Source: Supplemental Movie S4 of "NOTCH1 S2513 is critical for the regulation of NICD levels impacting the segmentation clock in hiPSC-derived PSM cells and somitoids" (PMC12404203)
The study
The authors grow presomitic mesoderm (PSM) cells and somitoids (3D aggregates that model somite formation) from human induced pluripotent stem cells. They test what changing one NOTCH1 residue, serine 2513 to alanine (S2513A), does to the segmentation clock. This serine lies in the region of the NOTCH intracellular domain bound by the ubiquitin ligase subunit FBXW7.

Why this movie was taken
It films a somitoid, most likely S2513A, in conditions that permit segmentation; a wild-type NOTCH1 somitoid was filmed for comparison. Already elongated somitoids were chosen and embedded at about 97 h of differentiation in 10% Matrigel with retinoic acid. Grey is bright-field. Colour is the YFP variant ACHILLES, reporting expression of the clock gene HES7 (apparently purple low, yellow to white high). Single panel; z-stacks of 245 µm every 10 min, from 100 to 126 h of differentiation. Scale bar 250 µm. No clock or axis labels are printed.

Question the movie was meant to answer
How does the HES7 reporter signal behave over time and along the somitoid, and what happens to the tissue's shape?

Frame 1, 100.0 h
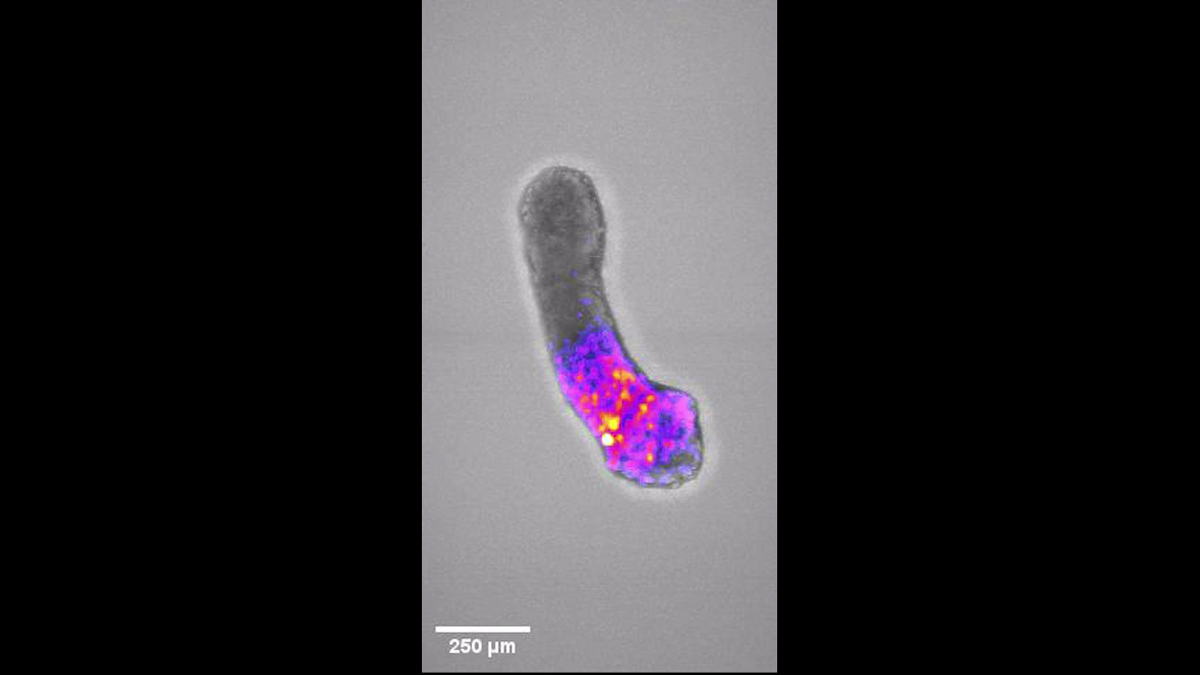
This somitoid is an aggregate of human iPSC-derived cells that has already laid out a head-to-tail axis. At its tail end, PSM cells would normally run the segmentation clock. HES7 protein represses its own gene, so expression rises and falls, about every 5 h in human PSM from other work, while NOTCH signalling couples neighbouring cells and feeds into the clock. As cells leave the posterior WNT/FGF environment they slow, arrest and form somites; Matrigel and retinoic acid help those somites become epithelial. FBXW7 normally binds the phosphorylated NOTCH intracellular domain and targets it for degradation. S2513A should weaken that binding and prolong NOTCH activity, so the movie asks whether oscillation, waves and segmentation survive.

At 100 h, the HES7 reporter is confined to roughly one half of the rod, which I take to be posterior, PSM-like tissue. The other half is almost silent, probably because its cells have left the clock-competent state. Within the active domain, expression is strongest partway along and weaker toward the tail tip, with a few very bright cells among dimmer neighbours. This could reflect a wave in transit, imperfect synchrony or uneven reporter levels; one time point cannot separate them. The outline is smooth, with no clear somite boundaries yet.

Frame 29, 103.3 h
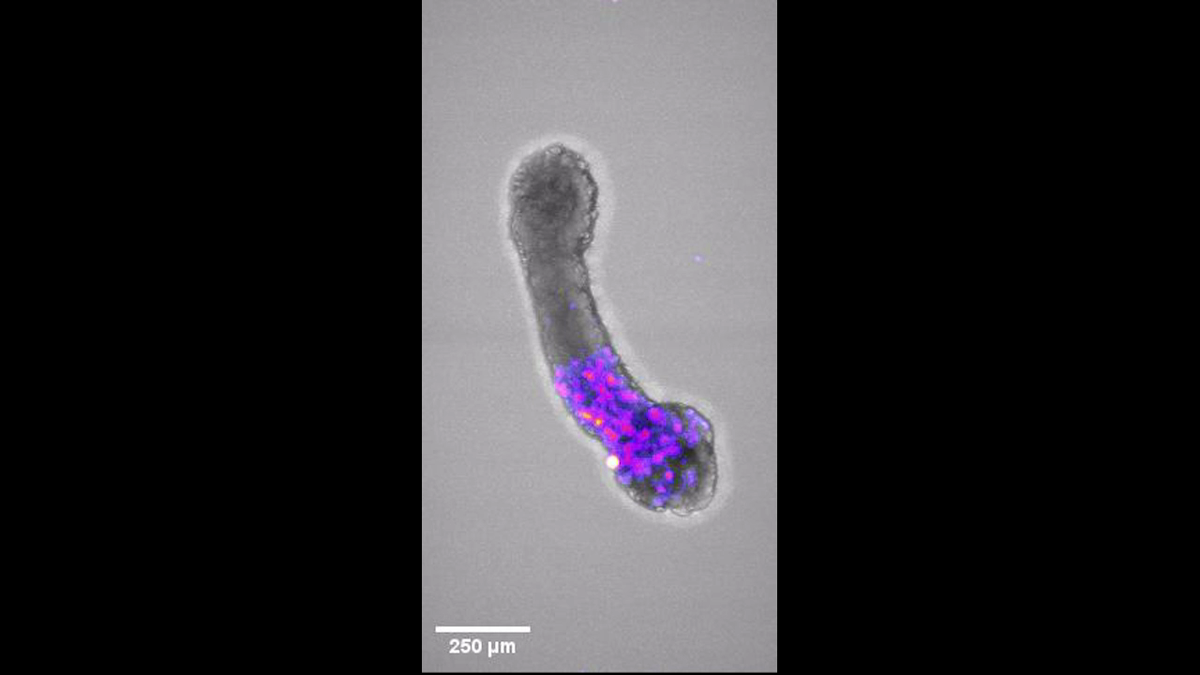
The PSM-like cells complete one HES7 pulse together. Reporter signal climbs across the active domain to a peak near 101.1 h, then falls to a low, patchy level by 103.3 h. The fall is as expected if HES7 protein shuts off its own gene and the short-lived reporter decays, so the clock can still turn down in this presumed S2513A tissue. Cells along the whole domain crest within about 0.3 h of each other, though scattered cells stay brighter and synchrony is imperfect. The anterior part of the domain loses half its signal roughly half an hour after the tail does. That is a weak hint of a headward wave, although the tip may simply be losing HES7. One pulse cannot give a period.

One very bright rounded cell on the flank stays bright right through the fall, so it is not following this cycle; it may be a slow reporter cell, dying or autofluorescent.

The somitoid lengthens by roughly 130 µm, mostly in its silent part, while the HES7 front retreats tailward, probably as cells leave the PSM state. No somite boundaries are clear.

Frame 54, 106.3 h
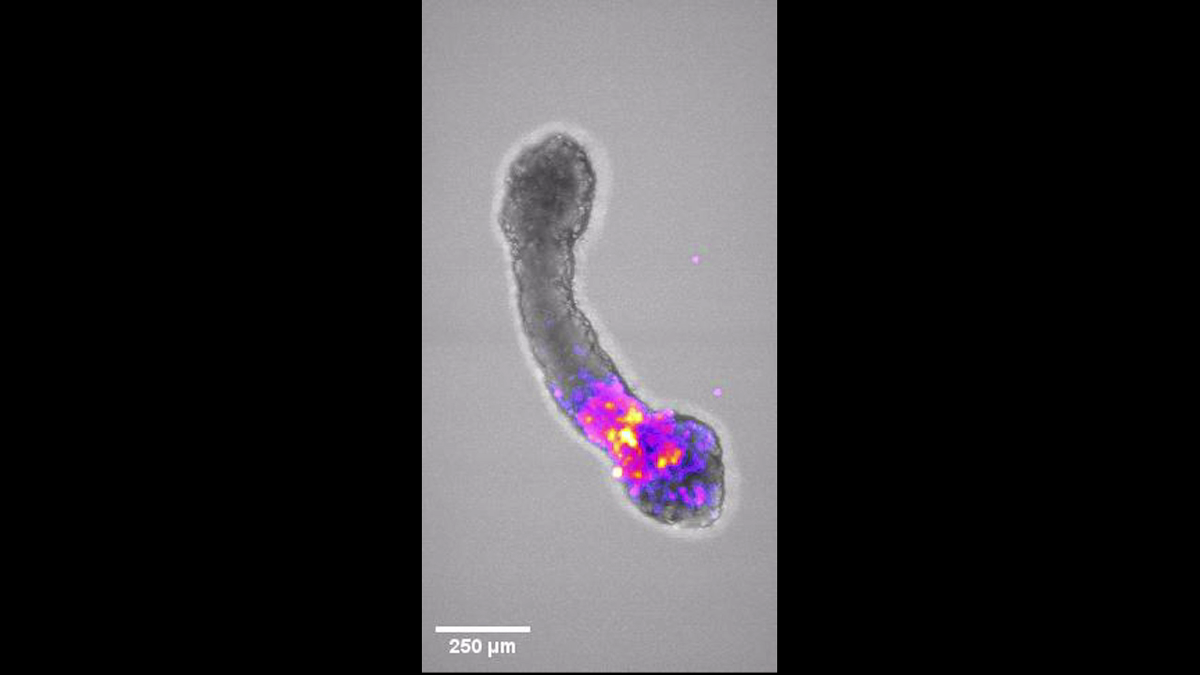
The PSM-like cells fire a second HES7 pulse, so the clock is cycling, not just switching off once. Reporter signal bottoms out near 103.8 h, rises quickly from about 104.3 h, and is highest around 105.8 h, with slight dimming in the brightest cells by 106.3 h. Peak-to-peak time is roughly 4.7 h, near the human clock, but one interval is too few to say whether S2513A changes the period.

The rise is strongest in the middle of the domain, where the shaft meets the tail bulb. Cells on either side of it start up together near 104.6 h and crest within about 0.3 h of each other, so this pulse is close to synchronous rather than a headward wave. Tail cells brighten only in patches, so they still cycle, but weakly. The most anterior cells of the last pulse stay dim this time, probably because they are leaving the PSM state as the active zone retreats tailward.

The somitoid lengthens by a further 110 µm or so and its silent shaft narrows, with slight edge undulations but no clear somite boundaries.

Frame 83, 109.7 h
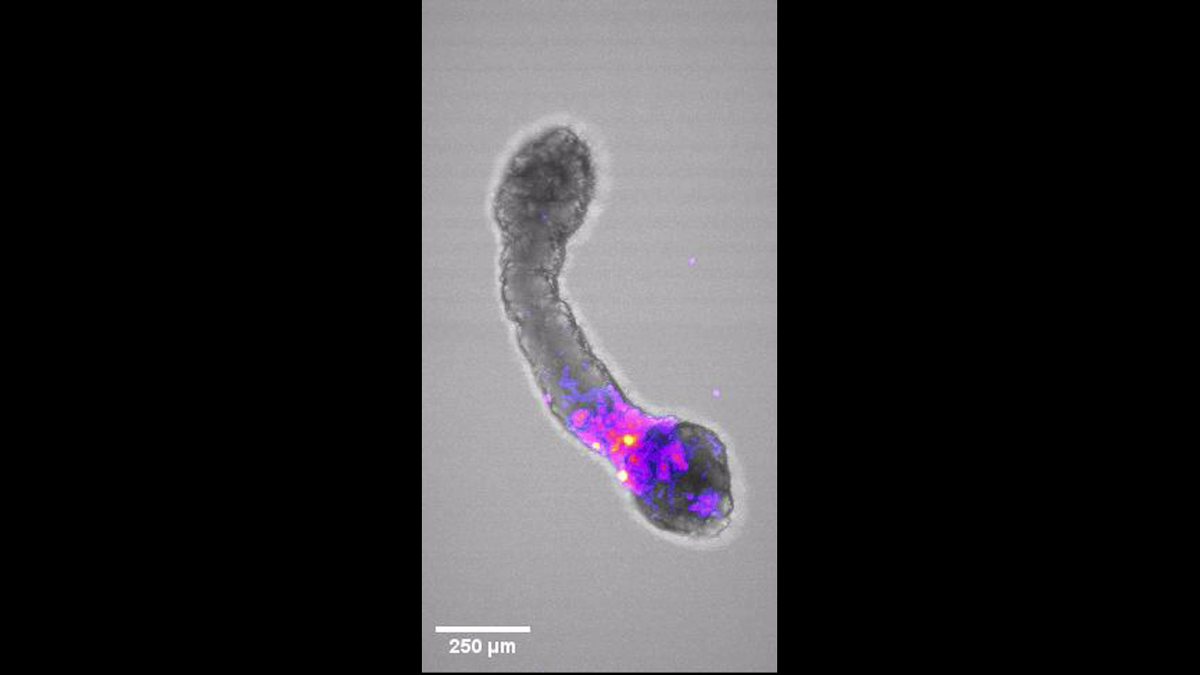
The PSM-like cells finish their second HES7 pulse and begin to climb again. Reporter falls steadily after 106.3 h to a low around 108.0-108.5 h, then partly recovers by 109.7 h, mainly where the shaft joins the tail bulb. The troughs are about 4.5 h apart, in line with the roughly 5 h human clock, so a presumed S2513A tissue still resets. This low is incomplete, at about half of the previous peak: a few cells at the junction stay bright throughout, so they are probably out of phase or slow to clear HES7.

Much of the tail bulb dims and stays low apart from scattered clusters, including one near the tail tip that brightens again by 109.6 h. Many other bulb cells are probably losing HES7 competence. No clear headward wave is visible.

The silent shaft, previously only slightly undulating, develops paired notches and a faint transverse line just below the head bulb by 109.1-109.7 h. These may be early segment boundaries forming as cells epithelialise, though buckling could look similar. The somitoid lengthens by about 80 µm.

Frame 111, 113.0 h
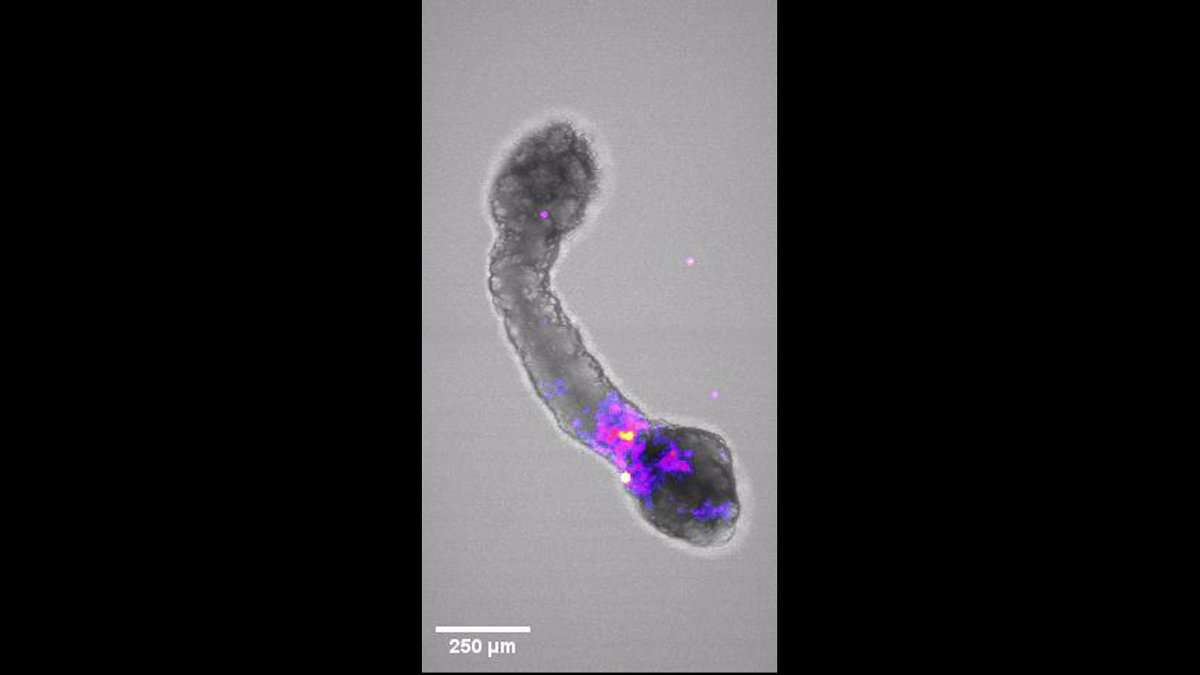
The PSM-like cells complete a third HES7 pulse, weaker in spread than a whole-domain cycle. Reporter continues its climb at the shaft-bulb junction, is highest around 110.3-110.8 h, then declines from about 111.3 h to a patchy low by 113.0 h. The last two peaks are therefore about 4.5 h apart, close to the human clock, so these presumed S2513A cells still cycle, with no obvious slowing.

The pulse stays almost in place: junction cells, a cluster inside the bulb and a small patch near the tail tip brighten and fade roughly together, with no clear headward wave. Cells on the shaft side lose signal, leaving only isolated dim ones, probably as they exit the PSM state. Most of the bulb is now nearly silent, so its HES7-competent pool seems to be shrinking, although dense tissue may hide some signal.

The faint transverse line near the head bulb has not sharpened, weakening my reading of it as a somite boundary. The shaft edge remains notched, and the somitoid lengthens by only about 55 µm.

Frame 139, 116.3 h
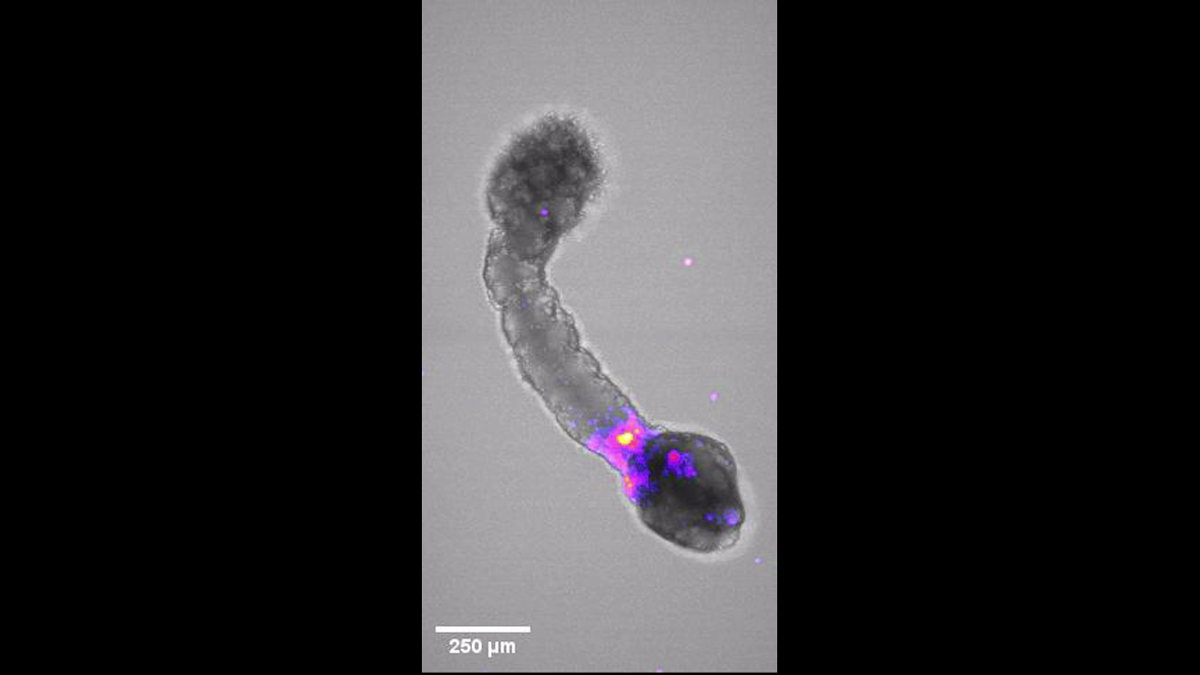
The PSM-like cells at the shaft-bulb junction fire a fourth HES7 pulse, but a smaller, more confined one. Reporter climbs from 113.0 h, is highest around 114.7-115.2 h, then eases by 116.3 h. The cluster inside the bulb crests with the junction. The peak comes about 4-4.5 h after the third, so the clock still shows no slowing. A core of junction cells stays bright from trough to trough, so these cells probably clear HES7 incompletely or cycle out of phase. Prolonged NOTCH activity could contribute, but this movie alone cannot show it. The small patch near the tail tip rises faintly near 114 h and is fading by 116.3 h. No headward wave is visible.

The bright flank cell, steady through the earlier pulses, dims by 116.3 h; it may be a slow reporter cell or a dying one.

Near the head bulb, deeper notches now set off a bead of shaft about 200 µm long, reviving the case for a segment boundary, though buckling remains possible. The head bulb's edge turns ragged, probably as cells loosen or shed.

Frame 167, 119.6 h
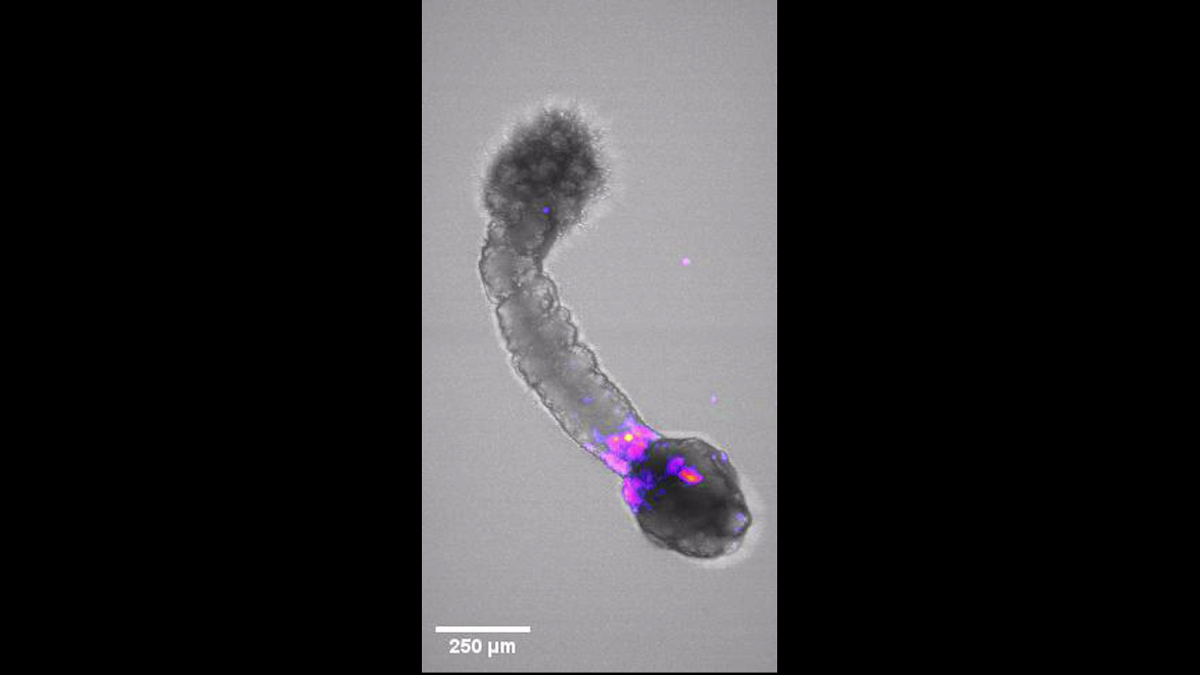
The PSM-like cells manage only a partial fifth HES7 pulse. After the fourth, the shaft-junction group loses about a third of its reporter by 117.3 h and then drifts slowly down to 119.6 h without a clear new rise. Its positive patch keeps shrinking, while the cells left in it stay about equally bright, with a small core that never goes dark. A cluster inside the bulb still cycles: it dims to a low around 117.6-118.6 h, then one patch brightens sharply, lifting the cluster by about half by 119.5 h, roughly 4.5 h after the fourth peak. Flank cells rise faintly at the same time, so the groups that still cycle look in phase. The patch near the tail tip goes silent by about 118 h. A shrinking PSM pool would explain the flattened rhythm, as would slow HES7 clearance; this movie alone cannot assign either to S2513A. No headward wave is visible.

Along the silent shaft, the notches deepen into rounded lobes, and the bead beside the head bulb stays set off. The persistence and spacing favour segmentation over passive buckling, but the lobes on the two sides do not pair cleanly and few boundaries cross the tissue. Elongation has nearly stopped, at roughly 30 µm.

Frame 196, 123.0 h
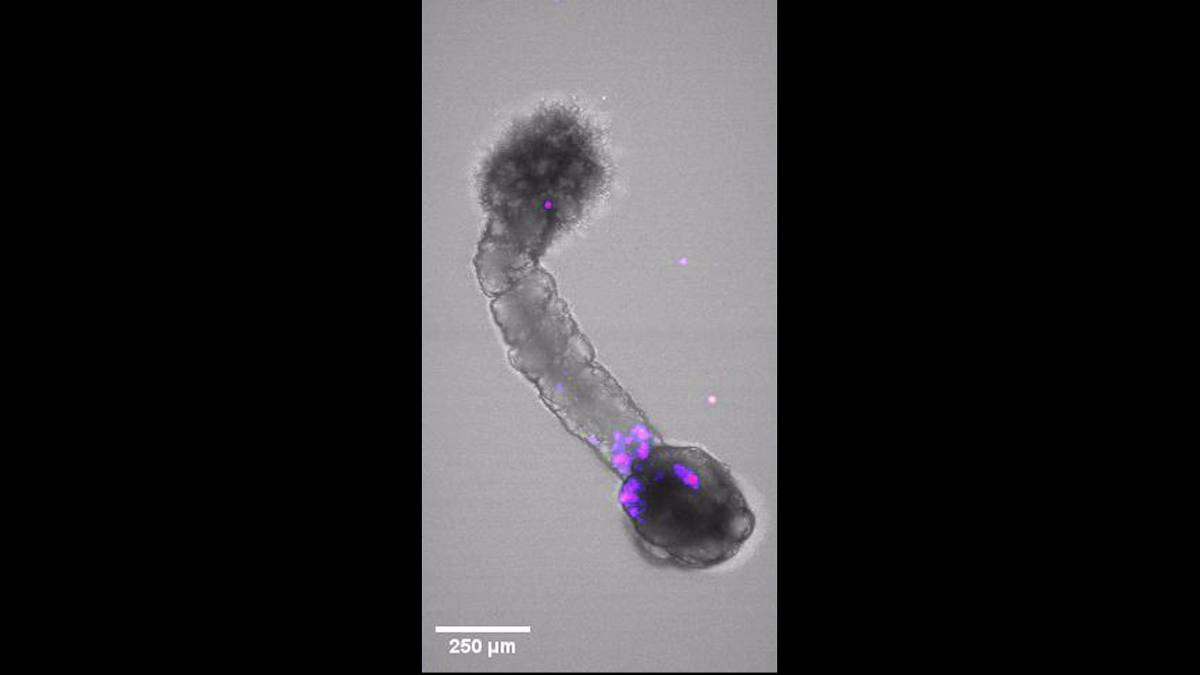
The remaining HES7-positive cells fade as their pool shrinks, with only weak traces of rhythm. The cluster inside the bulb falls from about 119.6 h to a low near 121.6-122.2 h and recovers barely by 123.0 h. Cells on the bulb's neck flank fall in step with it, losing about half their reporter by 121.3 h, then level off with a slight late rise. Shaft-junction cells lose signal throughout, faster after about 121 h. Their last very bright core cell goes dim near 122 h, and the group breaks into dimmer, separate cells. The inner and flank groups therefore stay roughly in phase, while the junction runs down. Exit from the PSM state probably explains most of that loss, though damped or slowly cleared HES7 could look the same. S2513A could contribute, but this movie cannot show that. No headward wave is visible.

Along the shaft, a cleft beside the anterior bead now crosses much of the tissue, strengthening the case for a segment boundary there. Farther tailward, lobes remain unevenly paired. Elongation stays slow.

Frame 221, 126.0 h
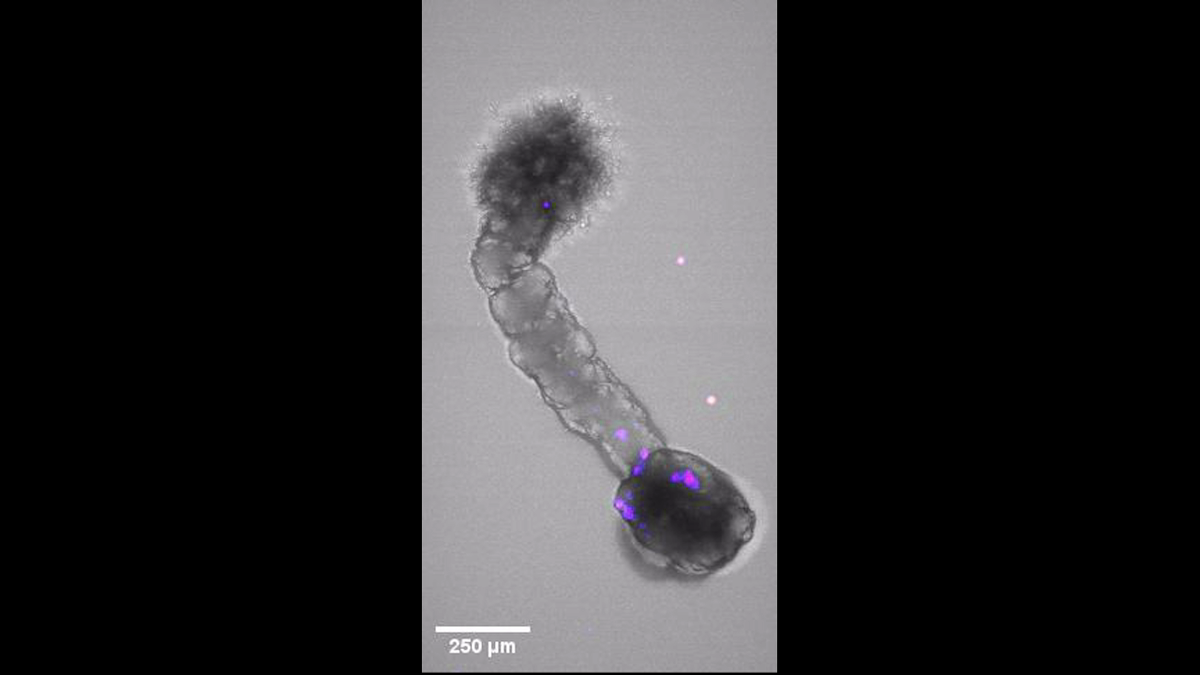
The clock-competent pool shrinks to a few small groups near the neck of the tail bulb. Shaft-junction cells lose most of their HES7 reporter between 123.0 and 125.5 h, leaving only a few positive cells by 126.0 h, probably through exit from the PSM state, perhaps with a falling clock phase. Flank cells hold their signal until about 124.3 h, spread thinly tailward along the bulb's edge, then weaken. The cluster inside the bulb remains on throughout. Its dip near 125.3 h and partial recovery are too small and brief to count as a cycle. No tissue-wide pulse or headward wave forms. The signal is too weak to tell lost synchrony from damping or simple loss of PSM cells. The wild-type somitoid filmed for comparison still has a HES7 domain roughly 300 µm long at this stage, so this one runs out earlier, though each movie shows a single sample.

The silent shaft keeps shaping itself: the cleft behind the anterior bead now crosses nearly the whole width, and the next lobe is rounder and better set off, roughly 130 µm long, with a faint second line behind it. Segmentation therefore looks likely anteriorly, but remains irregular farther tailward. Elongation is minimal.

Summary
In this somitoid, PSM-like cells run a HES7 clock at the tail end, while cells that have left the PSM state build the silent shaft. At 100 h, reporter fills about half the rod. The cells then pulse with peaks near 101.1, 105.8, 110.5 and 114.9 h, about 4.6 h apart, consistent with HES7 repressing its own gene. Each later pulse involves fewer cells, as the active zone retreats to the neck of the tail bulb and most of the bulb goes dark. A partial fifth pulse near 119.5 h is clear only in a cluster inside the bulb and faint on its flank, while the junction group simply runs down; only small groups remain positive at 126 h. The somitoid lengthens from about 930 to 1,185 µm by 106.3 h, then ever more slowly to about 1,420 µm by 123 h. Its shaft notches from about 109 h, then forms lobes, with a cleft behind the anterior bead by 123 h. Loss of PSM cells probably explains most of the fading rhythm; damping or weaker coupling may add to it.

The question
The movie answers partly. HES7 reporter oscillates: four pulses are plain, with lows near 103.8, 108.3 and 113.0 h, but they weaken. Along the axis, signal retreats tailward and narrows (compare 100.0, 113.0 and 126.0 h). Pulses 1 and 2 crest almost together along the domain; only the slightly later anterior fall of the first hints at a headward wave. In published human somitoids, waves also become less visible once somites are forming (PMC9050736). The tissue elongates, then its smooth shaft becomes lobed (119.6 and 126.0 h), so segmentation looks likely anteriorly but irregular farther back. Without molecular markers, the lobes are not proven somites. The wild-type somitoid filmed the same way gives six pulses about 4.3 h apart, falls to 23-36% of each preceding peak where this one's first three falls reach only 36-61%, keeps a long HES7 domain, and forms about four boundaries crossing the shaft by 116 h. With one somitoid each, this is suggestive of incomplete resetting and weaker segmentation in the presumed S2513A tissue, not proof, and projected signal may hide waves or deep cells.

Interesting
1. The anterior bead forms from tissue already HES7-silent at 100 h, and the lobe behind it from tissue at the HES7 front. Lobes farther tailward come from cells that were HES7-positive then and pulsed at least once on film. The filmed pulses therefore probably did not pattern the bead, but could have patterned the irregular lobes. Confidence is moderate. Photoconverting shaft cells at 100 h, then staining for MEOX1, UNCX, TBX18 and N-cadherin, would test this.

2. Most tail-bulb cells lose HES7 reporter early, leaving the active zone at the neck rather than the tip. The wild-type bulb also develops a silent side but keeps HES7 along the other side to the tip, so dense tissue alone is an unlikely cause. In published somitoids the posterior end holds neuromesodermal progenitors and neural cells are rare (PMC9050736), so a progenitor state is a better guess than neural fate. Confidence in the dimming is high, in fate low. Staining cleared samples for TBXT, SOX2 and TBX6, with two-photon imaging, would separate these.

3. The head bulb becomes ragged from about 115 h and fringed by 126 h. The wild-type head does the same, so this is not specific to the mutation. Its cells may be invading the Matrigel as mesenchyme, or dying and shedding. Confidence in the cause is low. Single-cell tracking, cleaved caspase-3 and TWIST1 staining would distinguish them.

